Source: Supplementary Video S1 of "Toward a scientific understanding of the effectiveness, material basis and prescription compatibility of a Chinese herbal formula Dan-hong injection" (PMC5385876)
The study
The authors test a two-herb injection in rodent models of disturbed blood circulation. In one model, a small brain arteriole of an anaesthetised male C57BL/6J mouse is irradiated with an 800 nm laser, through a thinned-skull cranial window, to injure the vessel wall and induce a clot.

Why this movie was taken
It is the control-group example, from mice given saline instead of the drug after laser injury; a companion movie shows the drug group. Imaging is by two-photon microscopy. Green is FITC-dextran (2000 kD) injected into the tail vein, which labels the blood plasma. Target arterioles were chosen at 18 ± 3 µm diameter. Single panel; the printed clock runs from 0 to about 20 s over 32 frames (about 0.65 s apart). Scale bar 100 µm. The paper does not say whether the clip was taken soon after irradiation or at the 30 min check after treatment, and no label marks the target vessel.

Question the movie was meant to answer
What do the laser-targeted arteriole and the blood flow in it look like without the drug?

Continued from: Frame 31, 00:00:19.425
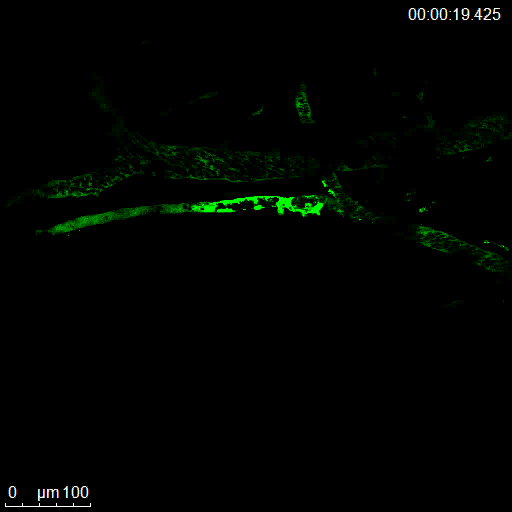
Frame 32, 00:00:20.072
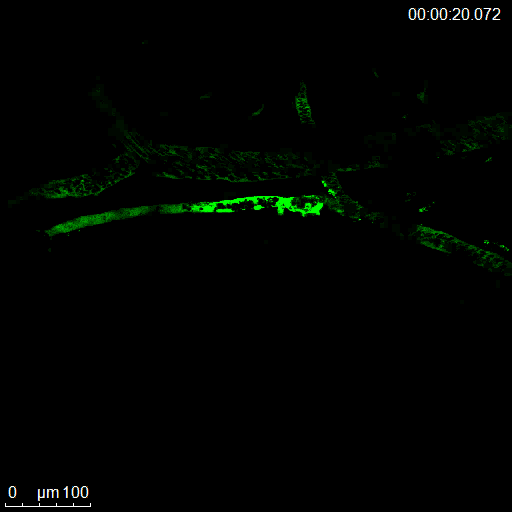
The plug still holds at the end of the clip, and the blood trapped beside it eases back slightly. The midway and inner cells slip about half a micrometre from the clumps and the cell at the dextran-rich edge about 1.5 µm, part of what they gained in the previous interval. This is another small recoil on a creep that has carried the midway cells about 21 µm, the inner one about 17 µm and the edge one about 8 µm over the clip. Even so, the speed never exceeded a couple of micrometres per second on average, far too little to supply tissue.

Red cells keep streaming around the blockage: sharp parallel lines now run from the faint upper branch into the wide neighbour, where they were broken before, as expected for laminar files of cells passing a junction. Its side branch shows new rounded outlines, and the short vessel has fresh crossbands. The capillary-like segment shrinks again, probably through a slight focus shift.

Over 20 s, this probable target arteriole shows neither reopening, visible clot growth nor a spreading leak. One saline example cannot show whether the drug would change that.

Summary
Pial arterioles supply the cortex, and a clot in one removes local flow while neighbouring vessels continue. FITC-dextran marks plasma; blood cells exclude it and appear as shadows. From 0 to 20.072 s, the probable target held the same dark clumps in very strongly labelled plasma, fixed to within about half a micrometre, consistent with a plug. Platelets and fibrin are unlabelled, so the plug's composition is inferred. The wide neighbour, probably a venule, and its branches acquired new red-cell patterns in every frame, so circulation continued around the blockage.

The blood beside the plug was not fully arrested. From the first seconds, single cells in the dimmer plasma crept toward the clumps at nearly constant average rates: about 1.6 µm/s for the outermost (nearly 30 µm in 19 s), 1.1–1.4 µm/s midway (over 20 µm in 20 s), 0.9 µm/s nearer (17 µm) and 0.4 µm/s at the dextran-rich edge (8 µm). Pauses and recoils of about a micrometre rode on this drift. I saw no reopening, clot growth or spreading leak, though the black background would hide a faint one.

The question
The movie answers this partly. Without the drug, the probable target is functionally blocked: clumps persist in dextran-rich plasma along about 150 µm, where the vessel is wider (about 18–24 µm) than the roughly 12 µm lumen beside it, and adjoining blood creeps at no more than about 1.6 µm/s on average, against 5–20 mm/s in most healthy mouse cortical arteries (PMC7077429). The frames at 0, 10.360 and 20.072 s show the fixed clumps and the drift, while changing streaks in the wide neighbour provide a flowing comparison. A dilated segment with bright walls and a dark mass also marked laser-induced clots in another study (PMC9198651), but here the target is not labelled and its plainer stretch is slightly under the selection range. There is no pre-injury view, and the delay after irradiation is unknown. The companion drug-group clip shows streaks of flowing cells passing a clumped mass in its vessel, but it is a different animal and magnification, so one pair cannot show a drug effect or how long blockage lasts.

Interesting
Cells slow and crowd at the dextran-rich edge while the clumps stay fixed and the lumen keeps about the same width along most of that stretch. Plasma may filter through a porous plug or leave by small branches or injured wall, with pressure coming from the tapered end. I am sure of the drift and unsure of its cause. Faster line scans with separately labelled red cells and small tracer could test it.

Plasma around the clumps is far more strongly labelled than flowing plasma, and its border stays near the same place as cells drift into it. Filtration may concentrate dextran, clot or damaged wall may bind it, or injury may add autofluorescence. The difference is clear; its cause is not. Imaging before dye, spectral measurement, photobleaching recovery and platelet and fibrin labels would separate these.

Small structures in the tissue, and the spurs beside the clumps, brighten and fade together about every 1.6 s. Breathing probably moves the tissue through the focal plane, but a faster rhythm sampled slowly could look the same. The cells' small recoils have a similar rhythm, so pressure or motion may both act. Faster imaging with respiration and pulse recorded would tell.

Strong spots persist beside the junction and far branch although cells pass nearby. They could be dextran held in injured endothelium or taken up by perivascular macrophages. I am unsure, since small vessels could look similar. Depth stacks before and after injury, with endothelial and macrophage markers, would help.

